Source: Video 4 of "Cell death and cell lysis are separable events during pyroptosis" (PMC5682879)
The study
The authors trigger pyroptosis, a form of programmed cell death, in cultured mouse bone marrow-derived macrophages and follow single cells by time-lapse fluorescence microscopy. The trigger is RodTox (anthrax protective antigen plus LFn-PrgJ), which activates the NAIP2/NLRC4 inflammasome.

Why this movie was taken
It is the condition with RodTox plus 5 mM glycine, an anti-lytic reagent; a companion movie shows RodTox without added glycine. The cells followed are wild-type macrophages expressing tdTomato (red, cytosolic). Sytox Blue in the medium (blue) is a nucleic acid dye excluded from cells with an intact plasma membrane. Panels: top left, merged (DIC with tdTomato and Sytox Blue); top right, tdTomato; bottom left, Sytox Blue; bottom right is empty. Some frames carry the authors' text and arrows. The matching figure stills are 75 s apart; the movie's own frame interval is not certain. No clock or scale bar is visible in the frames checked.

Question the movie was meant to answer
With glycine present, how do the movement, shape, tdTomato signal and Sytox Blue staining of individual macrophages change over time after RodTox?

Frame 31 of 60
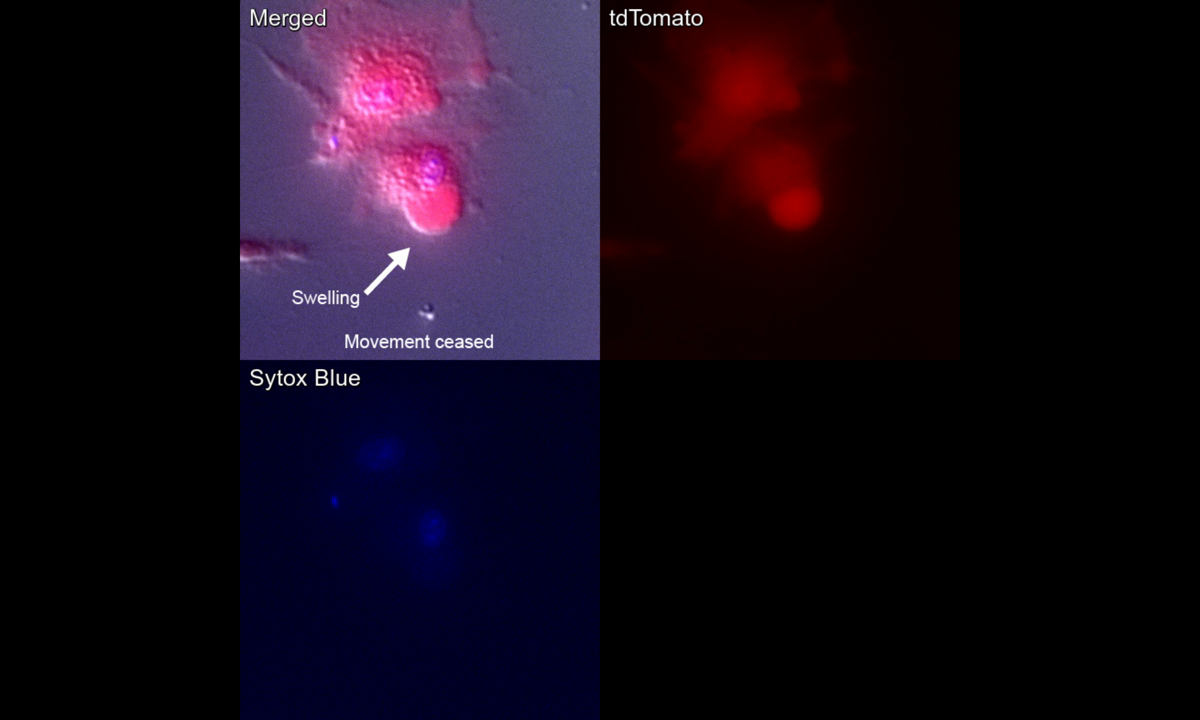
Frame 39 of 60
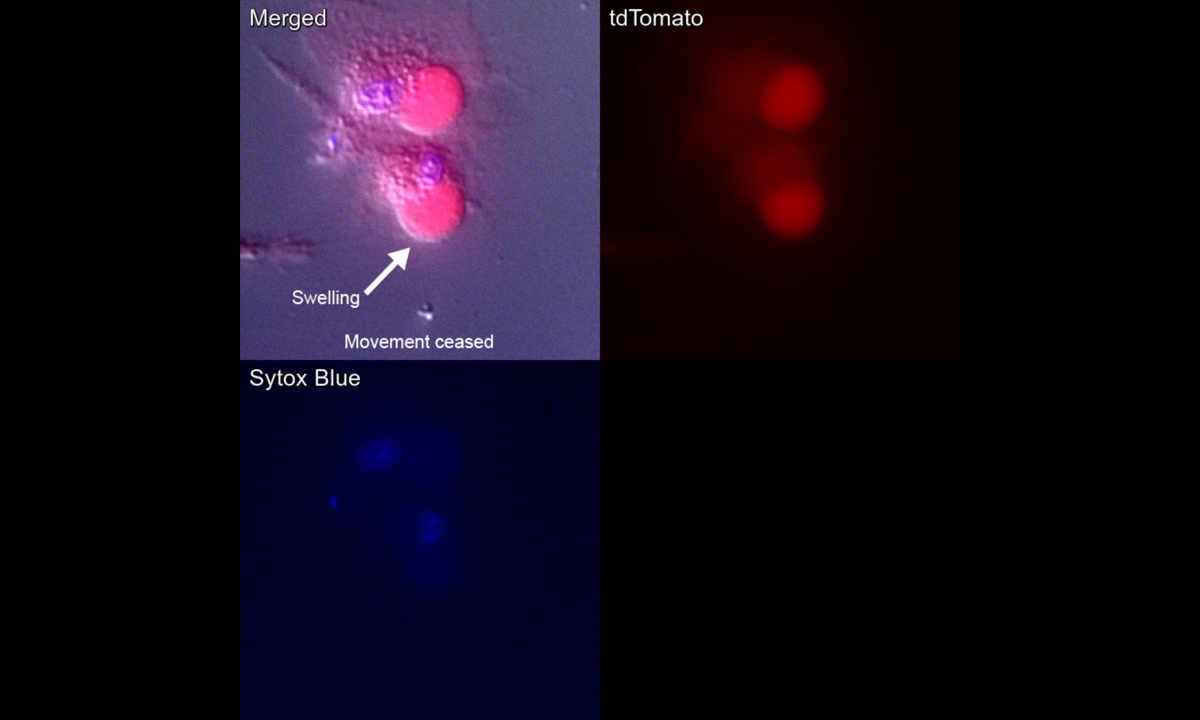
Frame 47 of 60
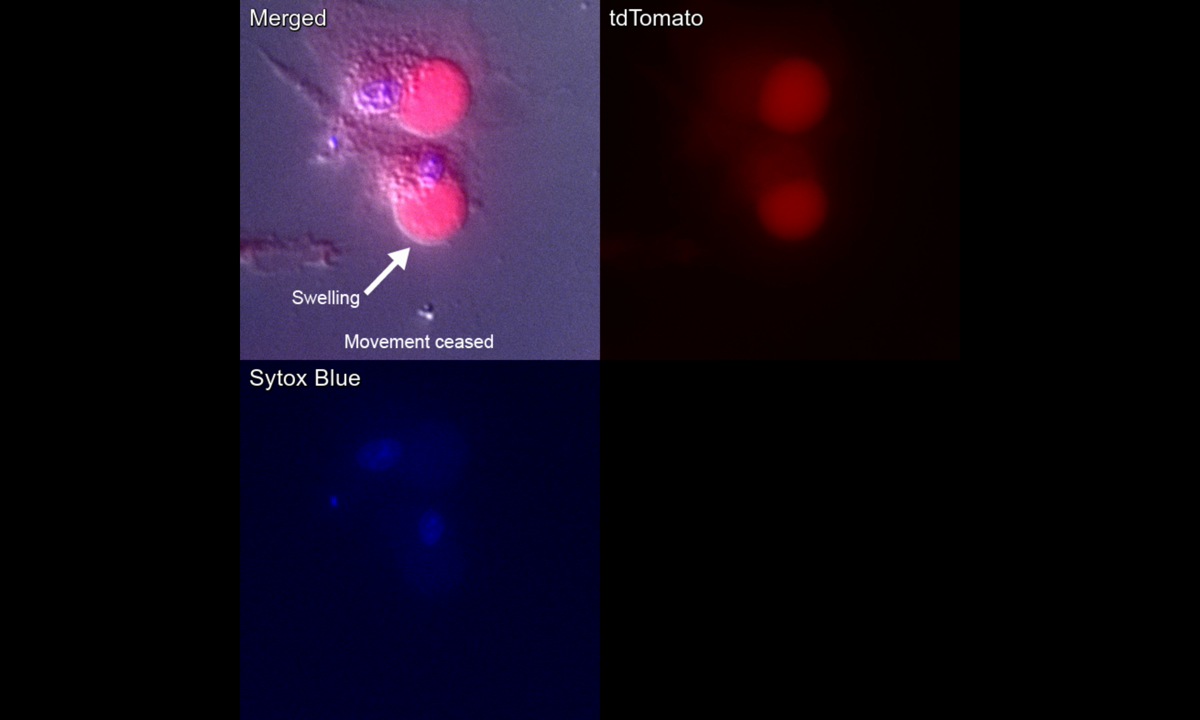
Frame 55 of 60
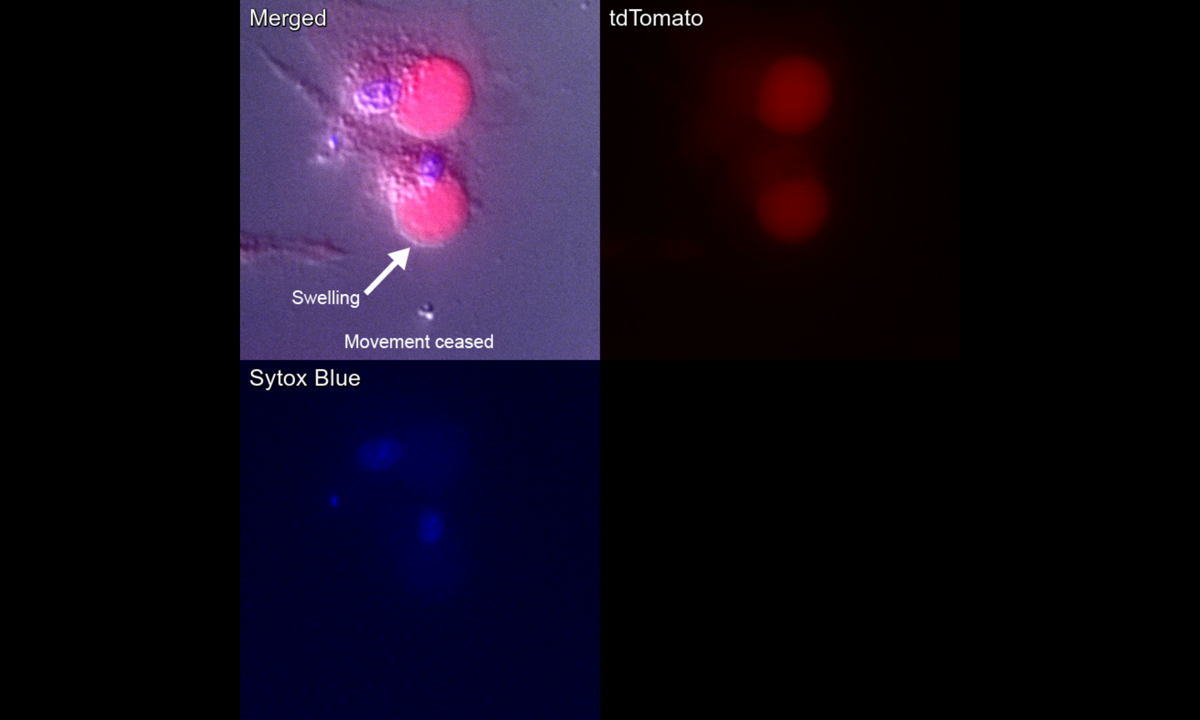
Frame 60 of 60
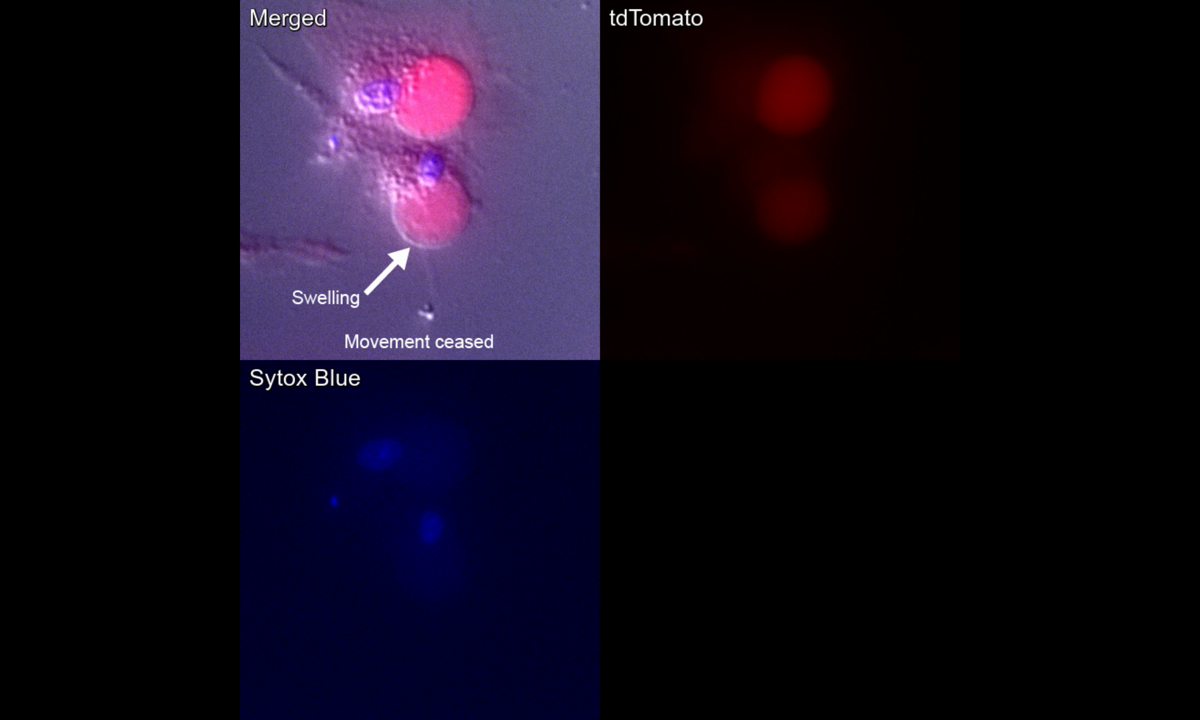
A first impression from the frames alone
The lower bleb loses tdTomato at an accelerating rate but keeps its shape and its Sytox Blue haze, suggesting a size-selective leak. From about frame 47 the lower bleb loses tdTomato faster than the equally illuminated upper bleb, and the loss speeds up by frames 58 to 60. Its outline stays round, and the faint Sytox Blue haze filling it still appears to be present at frame 60. If the haze is dye bound to RNA or ribosomes, then a 54 kDa protein is leaving while much larger assemblies stay. That would mean a restricted lesion or a growing set of pores rather than a tear, and an intermediate stage between dye permeability and lysis under glycine. The earlier notes treat the leak and the haze separately; the contrast between them is the new point. The haze is faint and compressed, so its constancy is a visual judgement.

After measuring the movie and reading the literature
Dying macrophage bubble leaks protein faster than dye-binding material
In one dead, glycine-treated macrophage the round bubble loses half its red protein at an ever faster rate while keeping about 95% of a faint nucleic-acid-dye glow; 2 of 21 other measured objects in the same field empty in the same accelerating way, but those lose part of the glow too.

The inference that matters here, a size-selective leak, is untested: nothing in these movies identifies the dye-bound material, measures whether it can move, or changes NINJ1. The one available control speaks against leaning on it. In Video 3, without added glycine, one cell loses almost all its tdTomato while cytoplasmic Sytox falls only from 11.6 to 7.4. Dye-bound material can stay behind even there.

What is seen is solid. Macrophages in pyroptosis become leaky, stop moving and push out a round bleb; with glycine they do not burst. In the lower of two blebs tdTomato falls to 49% between frames 47 and 60, the loss rate climbing from 1.5% to about 11% per frame. The upper bleb, equally bright at the start, loses a steady 1.5% or so and keeps 82%. The lower bleb's radius grows slightly and its haze keeps 95% (88% relative to its nucleus). The haze follows the bleb outline, so it is not nuclear glare, and steady nuclei, debris and neighbour exclude focus or display effects. The cell body drains in step.

How common is it? The movie is a crop of Supplementary Video 2. There, 3 of 22 measurable objects, this cell included, accelerate clearly. Four of 22 lost more than half of their tdTomato, and in all four haze outlasts it. But the three that lost over 80% kept only 72%, 56% and 37% of their haze, so material does leave or unbind as corpses empty. Without added glycine, one bleb in Video 1 loses over 80% of its tdTomato with haze unchanged, while one weak object there shows no contrast. The pattern is therefore not shown to depend on glycine.

A fixed set of pores should give a constant fractional loss, so I infer that permeability is rising in this corpse (about 85%). Slower exit of the haze could mean sieving by the membrane (about 40%) or a bound ligand (about 40%). RNA is plausible but was not tested.

The source paper already proposes size-limited escape through gasdermin pores under glycine: GFP leaves faster than tdTomato and LDH stays. Figure 4b follows this cell but appears to stop near frame 37, and Figure 2a gives averages. Gradual, size-dependent leakage is known for GSDME, and a size limit without NINJ1 in ferroptosis.

What is left as new is small: accelerating leakage in 3 of 22 objects, with dye-bound material leaving more slowly. Bleach recovery of the haze, an RNA label and proteins of graded size, with and without NINJ1, would decide the cause.

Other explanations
1. Immobile ligand: dye-binding material is in a gel or attached, so an open hole would not release it. For: haze survives near-total tdTomato loss without glycine in 1 of 1 cell in Video 3. Against: the bleb looks smooth in DIC and its haze filled uniformly as it inflated, but mobility is unmeasured. About 40%.
2. Unselective hole with slower diffusion of large complexes. For: haze does fall in the 3 most emptied objects of Video 2. Against: in this cell shape is kept and haze falls 5% while red falls 51%. About 15%.
3. Photobleaching: rejected as the main cause; the neighbour under the same light loses 18%. Authors report no comparable loss in unstimulated cells (data not shown).
4. Focus drift or detachment: rejected.
5. Nuclear glare or crosstalk: rejected.
6. Dilution by swelling: minor; radius +7%.
7. Display rescaling: rejected; debris, nuclei and upper bleb do not share the change. A power-law gamma would scale log rates but not make one cell accelerate (inference).

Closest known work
Nearest: PMC5682879 (source, opened): same cells, size-limited loss of GFP/tdTomato with LDH kept under glycine. Left as new: only the single-cell speeding-up (3 of 22) and the contrast with dye-bound material; the cause is not shown.
Next nearest: PMC8720079 (passages opened): GSDME permeabilisation is gradual and dextran influx/efflux size-dependent; L929 cells, secondary necrosis.
PMC10987646 (passages opened): in ferroptosis, lack of NINJ1 limits the size of released proteins; lesions proposed to start small, then rupture.
PMC9754625 (passages opened): glycine-treated pyroptotic macrophages balloon like NINJ1 knockouts; NINJ1 clustering blocked.
PMC10611922 (passages opened): without glycine, proteins of 5-200 kDa are released equally while organelles stay. Contrasts with sieving; supports retention of large structures.
PMC6294780 (passages opened): swelling, then non-selective protein release.
PMC10556065 (passages opened): muscimol and glycine reduce HMGB1 release without blocking pores.
Older work on glycine and graded membrane defects is recalled from memory only; searches 33 and 36 did not find it.

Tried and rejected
- Glare, focus, bleaching, scaling, dilution, duplicate frames.
- Complete haze retention as a general rule: not supported. (138,346), near the panel edge, keeps 17% of red and 37% of haze; (20,265) and (315,61) keep 72% and 56% of haze. Omitted from my first draft: (138,346) and the two weak Video 1 objects.
- Glycine specificity: not supported; the Video 1 bleb behaves alike.
- Haze as proof of an intact or finely perforated membrane: not supported; Video 3.
- A faint DIC streak below the bleb from about frame 53 looked like a jet or tether. Contrast was 4-8 to frame 50 and 7-11 after, overlapping; red just outside the bleb fell. Not used.
- Fast-loss objects with rising blue, such as (373,83), (70,39), (218,87) in a check, were cells only just becoming permeable or nuclei; not counted.
- The automatic filter missed the obvious Video 1 bleb beside a bright nucleus; it was measured by hand. So 22 is the set that passed the filters, not all blebs.

